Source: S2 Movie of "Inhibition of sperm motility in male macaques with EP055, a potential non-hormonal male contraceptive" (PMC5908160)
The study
EP055 was designed to bind EPPIN, a protein on the sperm surface. The authors infused four adult male rhesus macaques (Macaca mulatta) intravenously with a single low dose and later a single high dose, collected semen at intervals, measured the drug in plasma and semen, and scored how the sperm moved.

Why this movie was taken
It shows sperm from one male, number 28043, in a late sample after the high dose (125–130 mg/kg); the matching still in the paper is from 18 days after infusion. A companion movie shows the same male at 28 hours. Samples were examined about 30 minutes after collection. The sperm carry no stated fluorescent label; the view is a single greyscale-looking microscope field, apparently filmed from a monitor, whose dark edge is visible. No clock or scale bar is printed, and frame interval and magnification are not stated.

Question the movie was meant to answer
How do the sperm move, and how are they distributed in the field, in this late sample after the high dose?

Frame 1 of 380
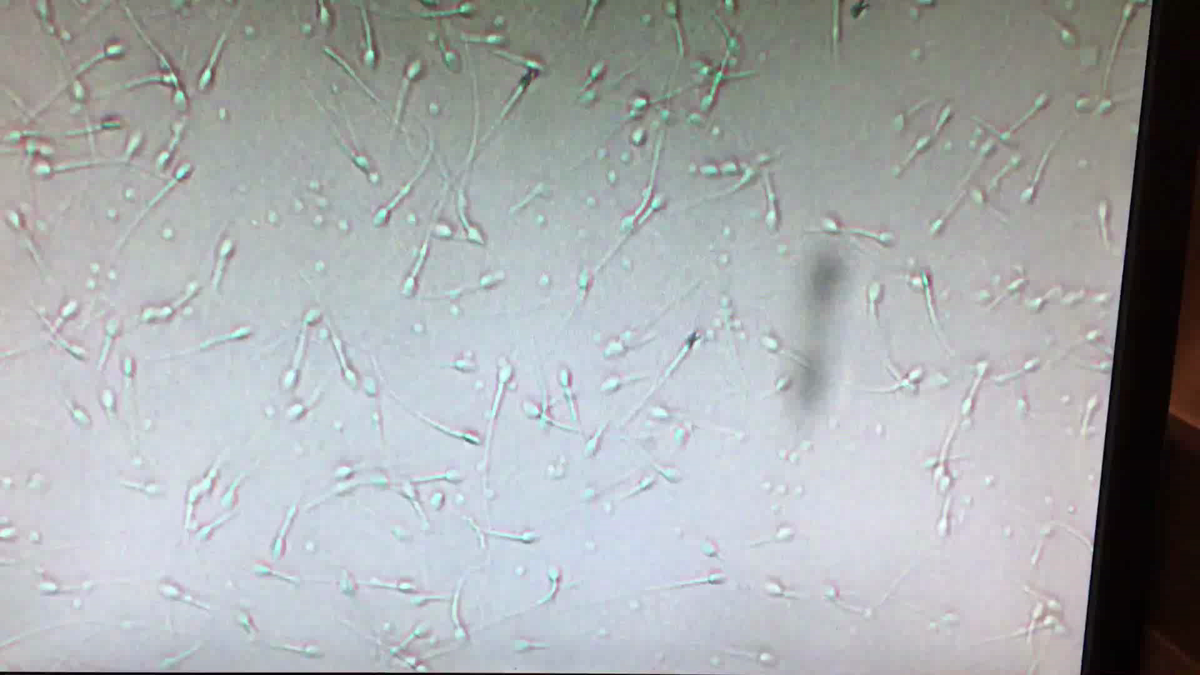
Ejaculated macaque sperm fill this field, each built to carry DNA in a flattened, oval head driven by one long flagellum. The thicker stretch behind many heads is probably the midpiece, where mitochondria wrap the axoneme; dynein motors slide its microtubules using ATP from respiration and glycolysis, while internal pH and calcium tune the beat. EPPIN sits on the sperm surface. In human semen, semenogelin binds EPPIN and holds sperm back, with lowered internal pH and calcium, until proteolysis releases them to swim. EP055 was designed to bind EPPIN and impose a similar restraint, so this late sample tests whether that restraint persists or has lifted as the drug cleared.

The sperm are abundant and spread across the whole field, their heads pointing in many directions. Most lie singly or cross a neighbour, and a few form small groups or head-to-tail lines, as in the close-up; no large clump dominates. These contacts could be adhesion or chance overlap in a crowded drop. The small round bodies among them are probably shed droplets or other semen particles. Many tails are straight or gently curved and traceable for much of their length, but one frame cannot separate still sperm from swimmers; the following frames must show who beats and who advances.

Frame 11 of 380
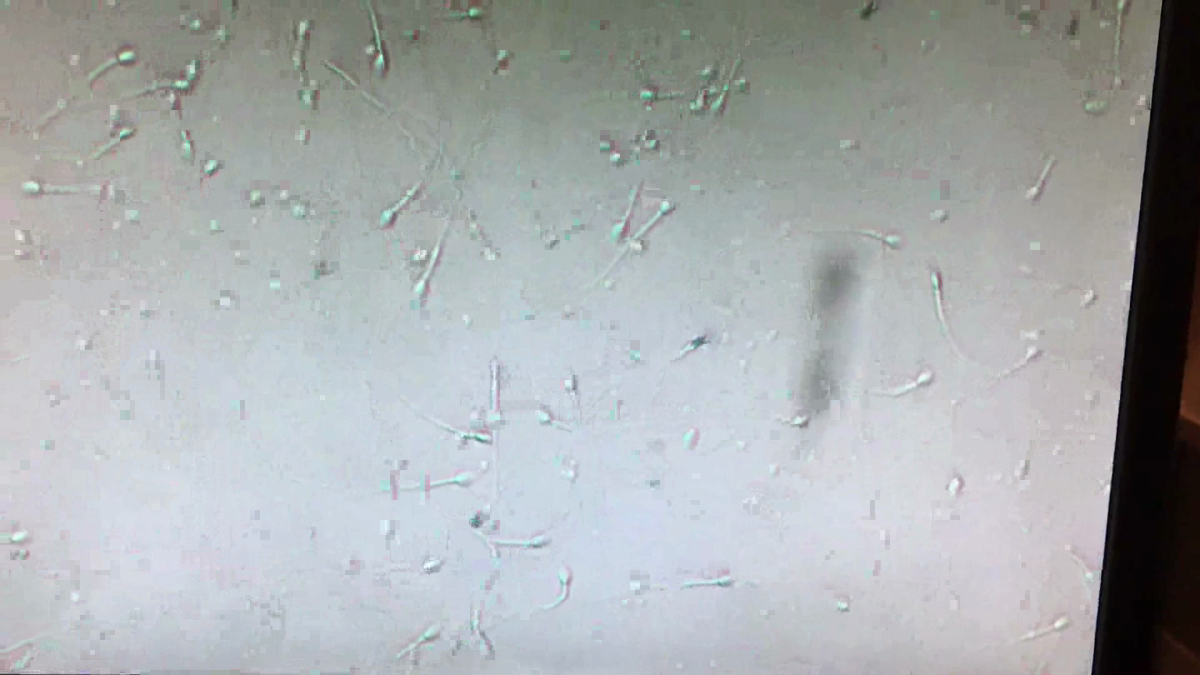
Many of these sperm are swimming, and the restraint EP055 was designed to impose is not holding the whole population. The lowest sperm in the head-to-tail line near the field's edge advances head-first away from the others, covering about one and a half to two head lengths at each fresh picture, and the rest of the line disperses within a few frames, except for one head that stays where it was. So the line was mostly swimmers crossing beside an anchored cell, which weakens adhesion as its explanation. Such steady displacement, unlike random jitter, implies flagella converting dynein-driven sliding into thrust, so ATP supply and axonemal control are probably adequate in these cells.

A second group stays in place, including a sperm beside that former line whose long tail keeps nearly the same curve. These cells may be immotile, dead or stuck to the glass; residual drug action cannot be separated from the ordinary non-motile fraction here. The apparent thinning is not sperm loss: video compression increasingly erases moving cells and spares still ones, so this frame cannot give a motile percentage.

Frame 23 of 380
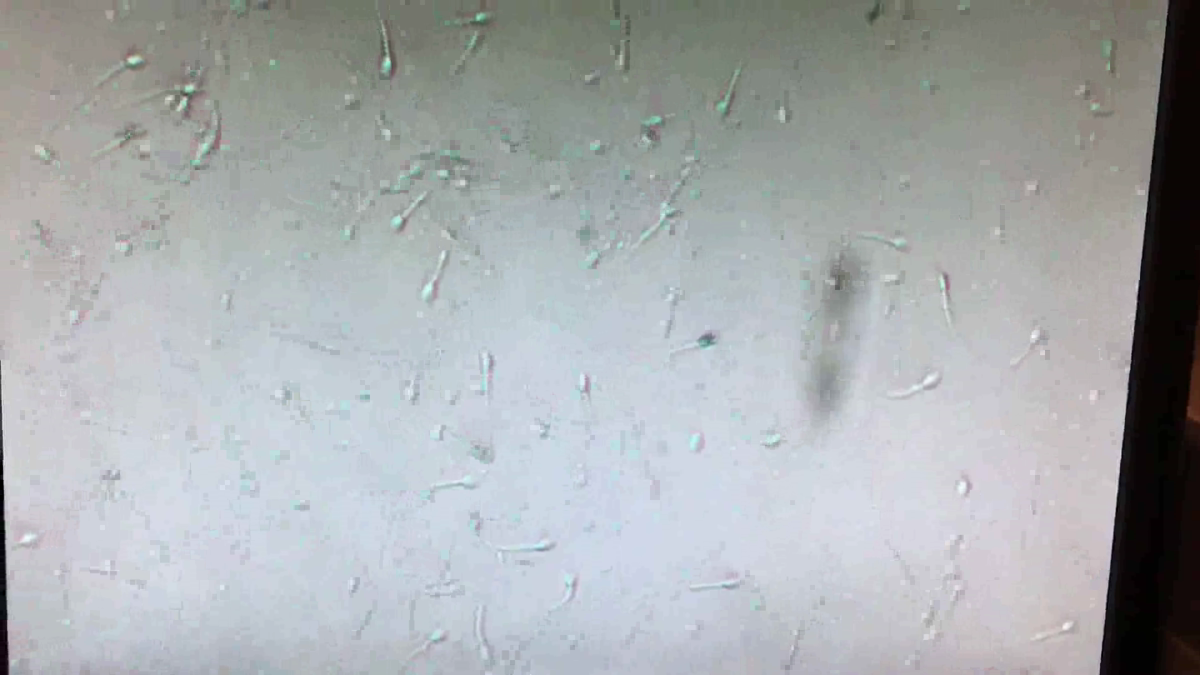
The population now shows a middle state between free swimming and stillness: some sperm are probably beating but getting nowhere. Beside the long-tailed stationary sperm, a neighbour slowly swings its midpiece to a steeper angle while its head moves only about a head length, after allowing for the slight drift all cells share. A weak or lopsided beat could do this, as could a beating cell partly tethered to the glass; passive flow is less likely because the two sperm beside it do not turn.

Elsewhere, the small group near the top centre loosens, leaving one sperm in place as its companions move off, which again fits transient crossing better than strong adhesion. Many other sperm still hold position and angle, so active and inactive cells share the same semen. That mixture argues against a uniform block by EP055, but cannot exclude residual action in some cells.

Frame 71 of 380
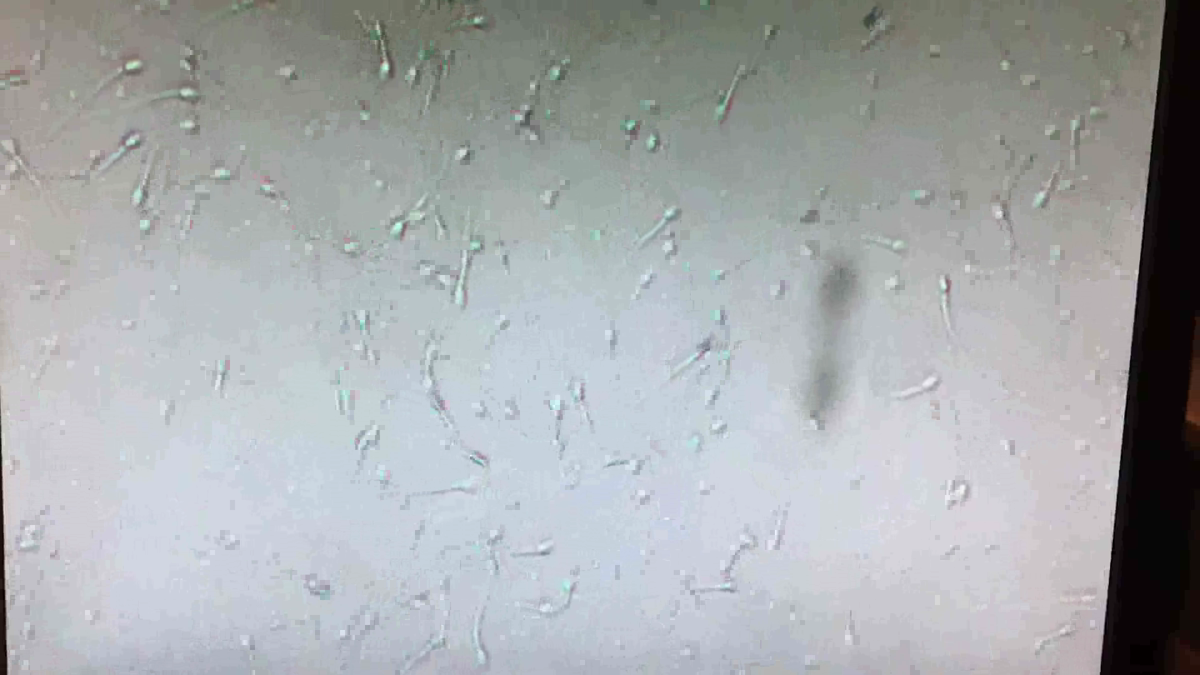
Free swimmers keep replacing one another among a smaller set of sperm that stay put, so active cells are crossing much of this drop. In the area near the field's left edge, nearly every sperm is new at each successive view, while one head at the edge holds its place through most of the interval. Several sperm elsewhere, including three near the opposite edge, also keep position and angle. Bulk flow would carry loose cells together, so flagellar swimming better explains the turnover; the stationary cells may be stuck to the glass or immotile.

A dark-headed sperm right of centre keeps its head in place while its tail, almost level near the start, swings about thirty degrees steeper, so it is probably attached by the head with a flagellum that can still move. A loose central cluster appears and breaks up within a few views, and a head-to-tail line has just formed nearby, again fitting passing encounters rather than lasting agglutination. EP055 is not producing a population-wide arrest here, though individual paths cannot be followed well enough to measure speed or progressiveness.

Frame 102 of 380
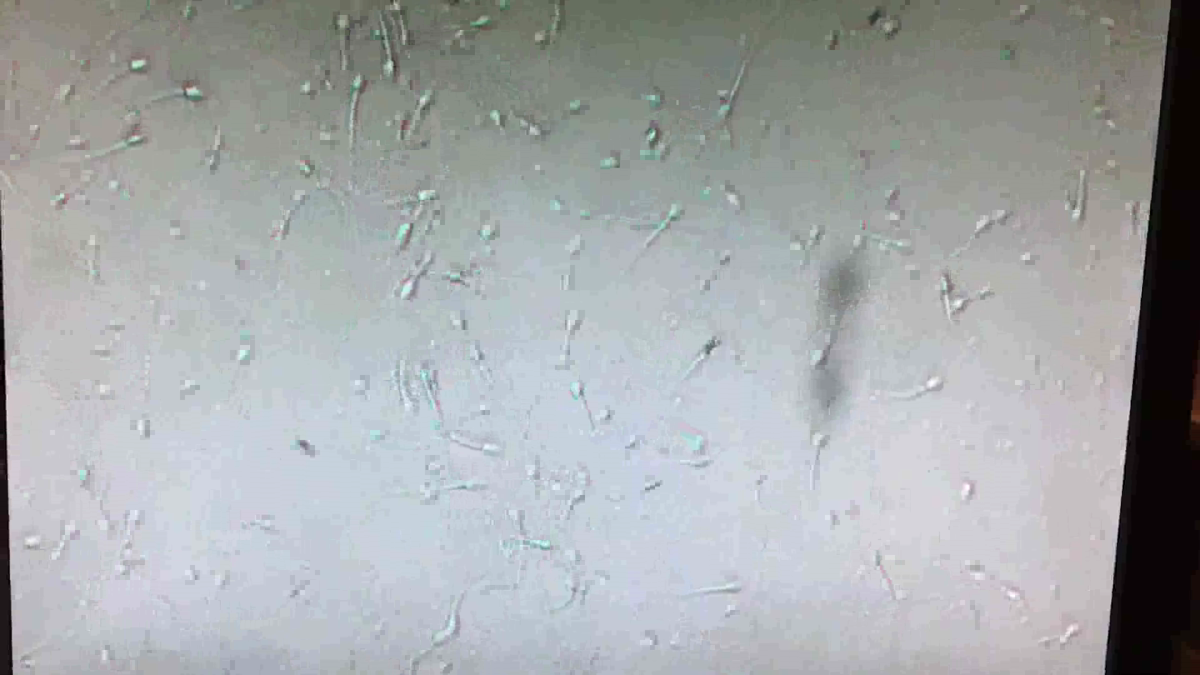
The sperm still fall into two lasting groups, swimmers and cells that stay put. Several sperm in the upper left and right half hold position and angle throughout, apart from the shared drift, as does the head at the left edge, while most cells around it are replaced between views. Because the same individuals remain still, brief pausing explains them poorly; adhesion to glass, immotility or death fits better, and residual EP055 action in some remains possible. Holding position is not the same as being inert, however: the dark-headed sperm right of centre swings its tail to nearly upright by mid-interval and part of the way back by the end, around a fixed head.

Many sperm become sharp together near the end of the interval as compression refreshes, supporting the view that apparent thinning hid moving cells. That clearer view shows abundant sperm throughout the field. Loose clusters near the top and bottom centre then open up, again favouring crossing over firm agglutination. One stationary sperm on the right now has another crossing it; whether that contact lasts is unknown.

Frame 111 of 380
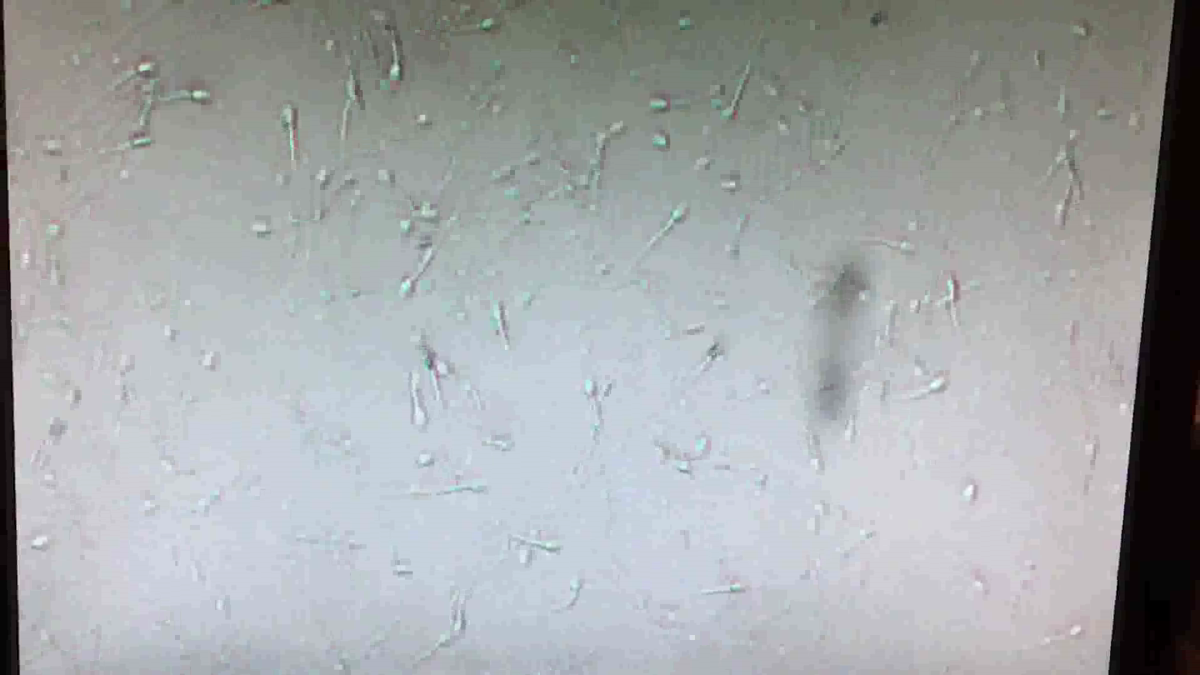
The swimmers keep crossing a stable background of stuck or inactive cells, and one open question from the last note is now settled. The sperm crossing the stationary cell on the right has gone, while that cell keeps its place and nearly its angle, so this contact was a passing encounter rather than lasting adhesion. At the upper left the reverse happens: a newcomer lies across the stationary sperm there, making a small cluster whose persistence must still be tested.

Near the left edge, a loose group of heads gathers and spreads out within a few frames, and almost every cell is replaced except the still head at the edge. Neighbours moving independently point to flagellar thrust rather than flow. Dynein is therefore probably still powered in these cells. Several still sperm elsewhere hold the same pose, probably stuck, immotile or dead; nothing here ties their stillness specifically to EP055.

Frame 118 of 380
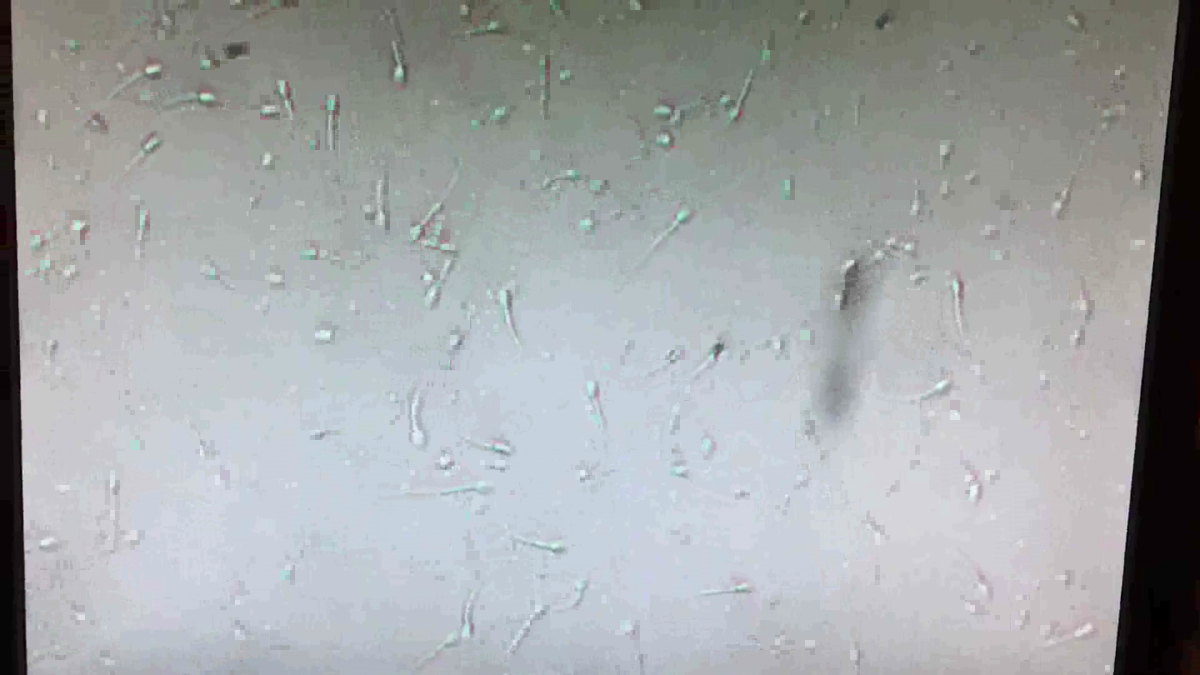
The sperm are meeting and parting freely, which answers the question left open at the upper left: the newcomer lying across the stationary sperm has gone, and the remaining cells keep their places. On the right, the branched group loses its crossing partners and leaves one sperm in place, while a group left of centre opens around another stationary cell. Repeated separation argues against strong head or tail adhesion. It also suggests that this part of the sample is fluid enough for swimming; primate semen normally gels through semenogelin, then partly liquefies by proteolysis.

Near the left edge, most cells are again replaced while the familiar still head remains, so active flagella are probably still driving the turnover. A momentary standstill of the whole field is probably a repeated video frame, not a shared pause. The same long-tailed cells elsewhere stay put; this interval cannot distinguish residual EP055 action from attachment to glass or ordinary immotility.

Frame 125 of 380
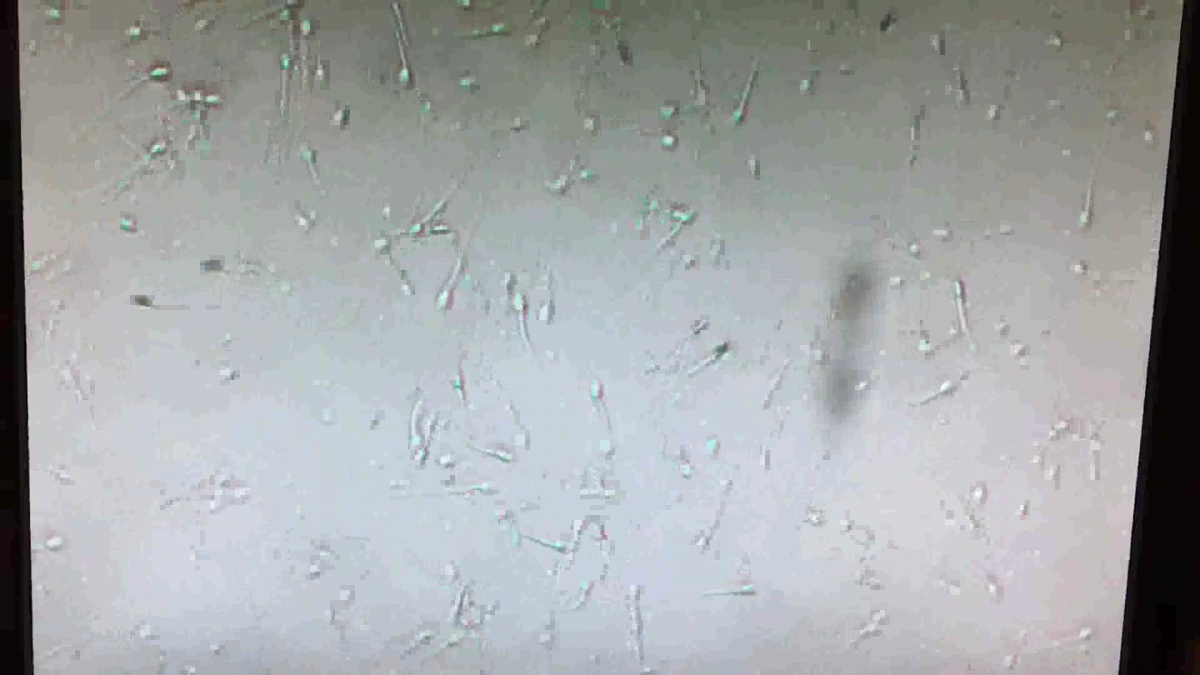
Some sperm now show the head-first advance that previously had to be inferred mainly from turnover. Near the left edge, two neighbours move by roughly one to two head lengths per fresh picture with their tails trailing, while a third advances obliquely along its own axis. A round-headed cell nearby also shifts along a path of its own, and the still head at the edge does not move, so bulk flow does not fit and flagellar thrust does; dynein in these swimmers must still be supplied with ATP. Both leading heads turn from bright to dark as they advance, perhaps because the flattened head rolls during the beat, although a focus change could look similar.

The established stationary cells keep their places while newcomers crowd around several of them. A small cluster of heads also assembles low on the left and loosens almost at once, whereas a new one at the upper left remains untested. EP055 is not blocking forward swimming in these cells; whether it holds the stationary ones is still unresolved.

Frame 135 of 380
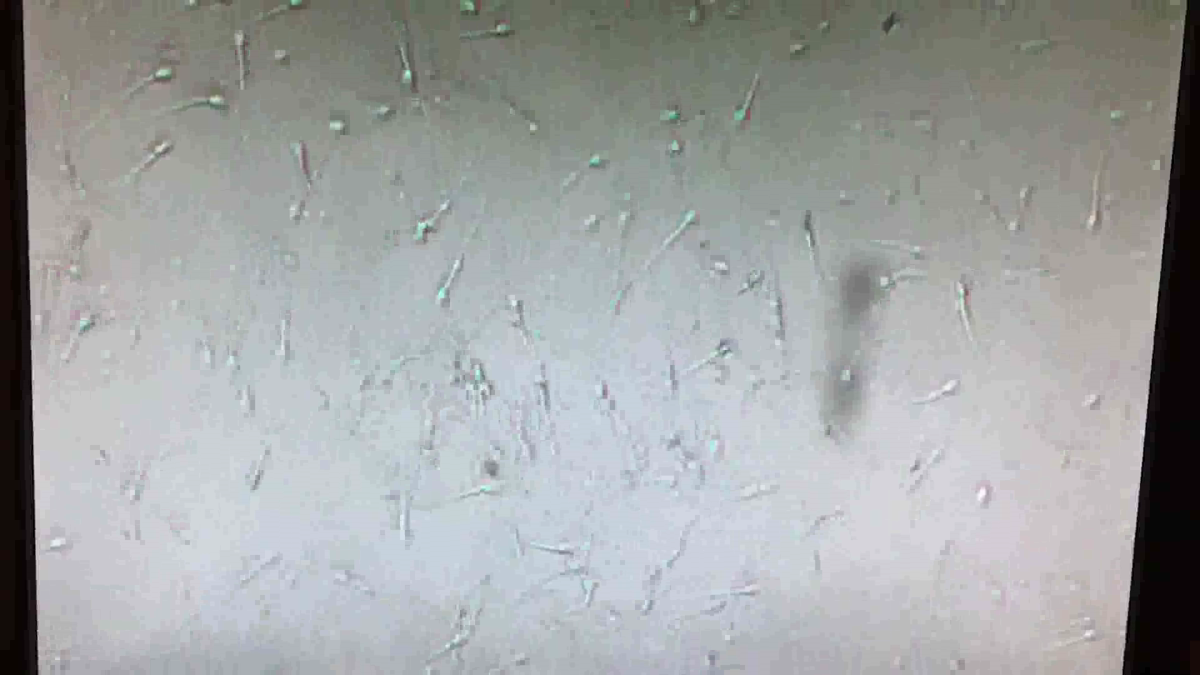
The swimmers continue to separate from cells they meet, settling the test left at the upper left: that cluster has dispersed, leaving one sperm beside the established still cells. The branched group left of centre and the looped group lower down also shed companions around cells that hold their places. Strong adhesion would have kept these partners together.

Near the left edge, the two dark-headed swimmers disappear from view and new sperm replace them, while the still head remains. Continued ATP-driven flagellar beating probably sustains this exchange. A denser group is now visible near the centre, partly because the video sharpens, so lasting aggregation is unproven.

Low in that group, a sperm that lay flat with its tail in view loses the visible tail and shows only a dark, blurred head in almost the same place. It probably tips up on an attached head, carrying its tail out of focus. The dark-headed sperm right of centre shows a brief bright patch as neighbours crowd it, as likely an overlapping head as a roll. EP055's contribution to the still cells remains unresolved.

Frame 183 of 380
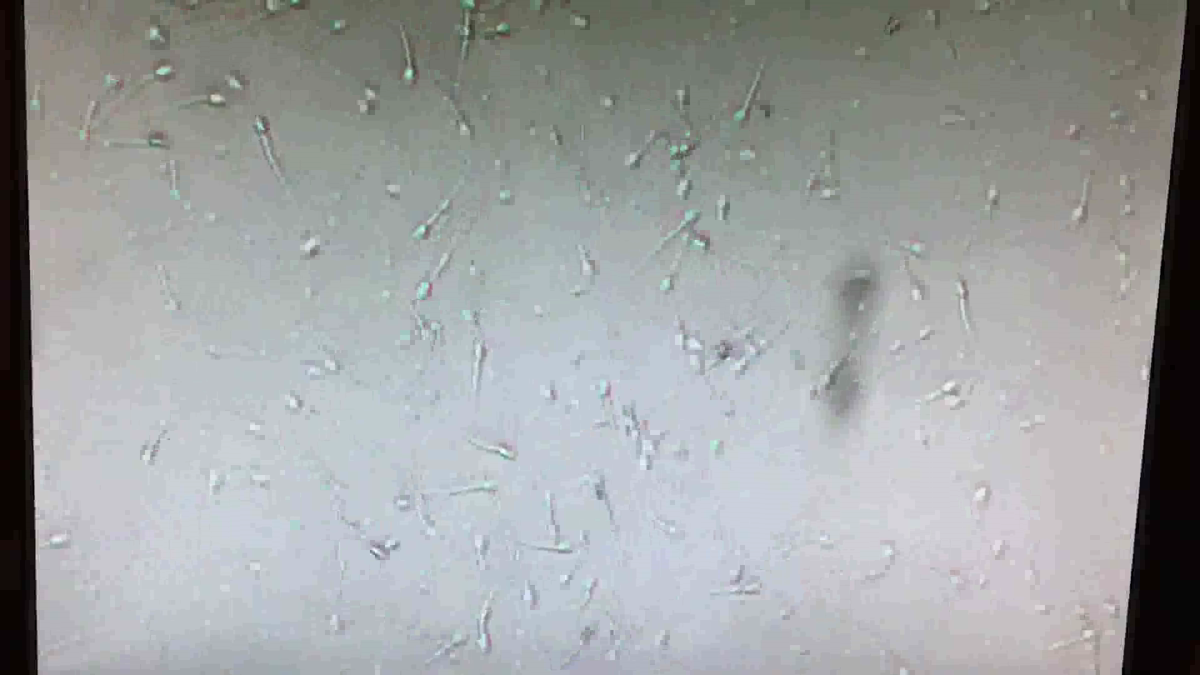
The dense central group left untested last time has come apart, so it was probably a chance gathering rather than lasting agglutination. Most of its members are gone within a few views, and an upright, dark-headed sperm is left holding its place, as do others nearby. Continued dispersal probably still depends on dynein-driven beating.

Just below, the sperm that had tipped to a dark, blurred head lies flat again, shows its midpiece and tail, and stays there. It lay in this place before, so this is not a swimmer newly settling. A cell held loosely by its head could tilt and return this way; mouse sperm tethered at the head base also reorient by reversible attachment (PMC4354980).

At the upper left, one of three anchored sperm turns from bright- to dark-headed as its tail swings about twenty degrees flatter, while the other two stay bright. That points to local rolling or tilting rather than refocusing. The dark-headed sperm right of centre stays dark, and companions now surround it; another cluster lies near the top centre. Both need time to show whether they persist.

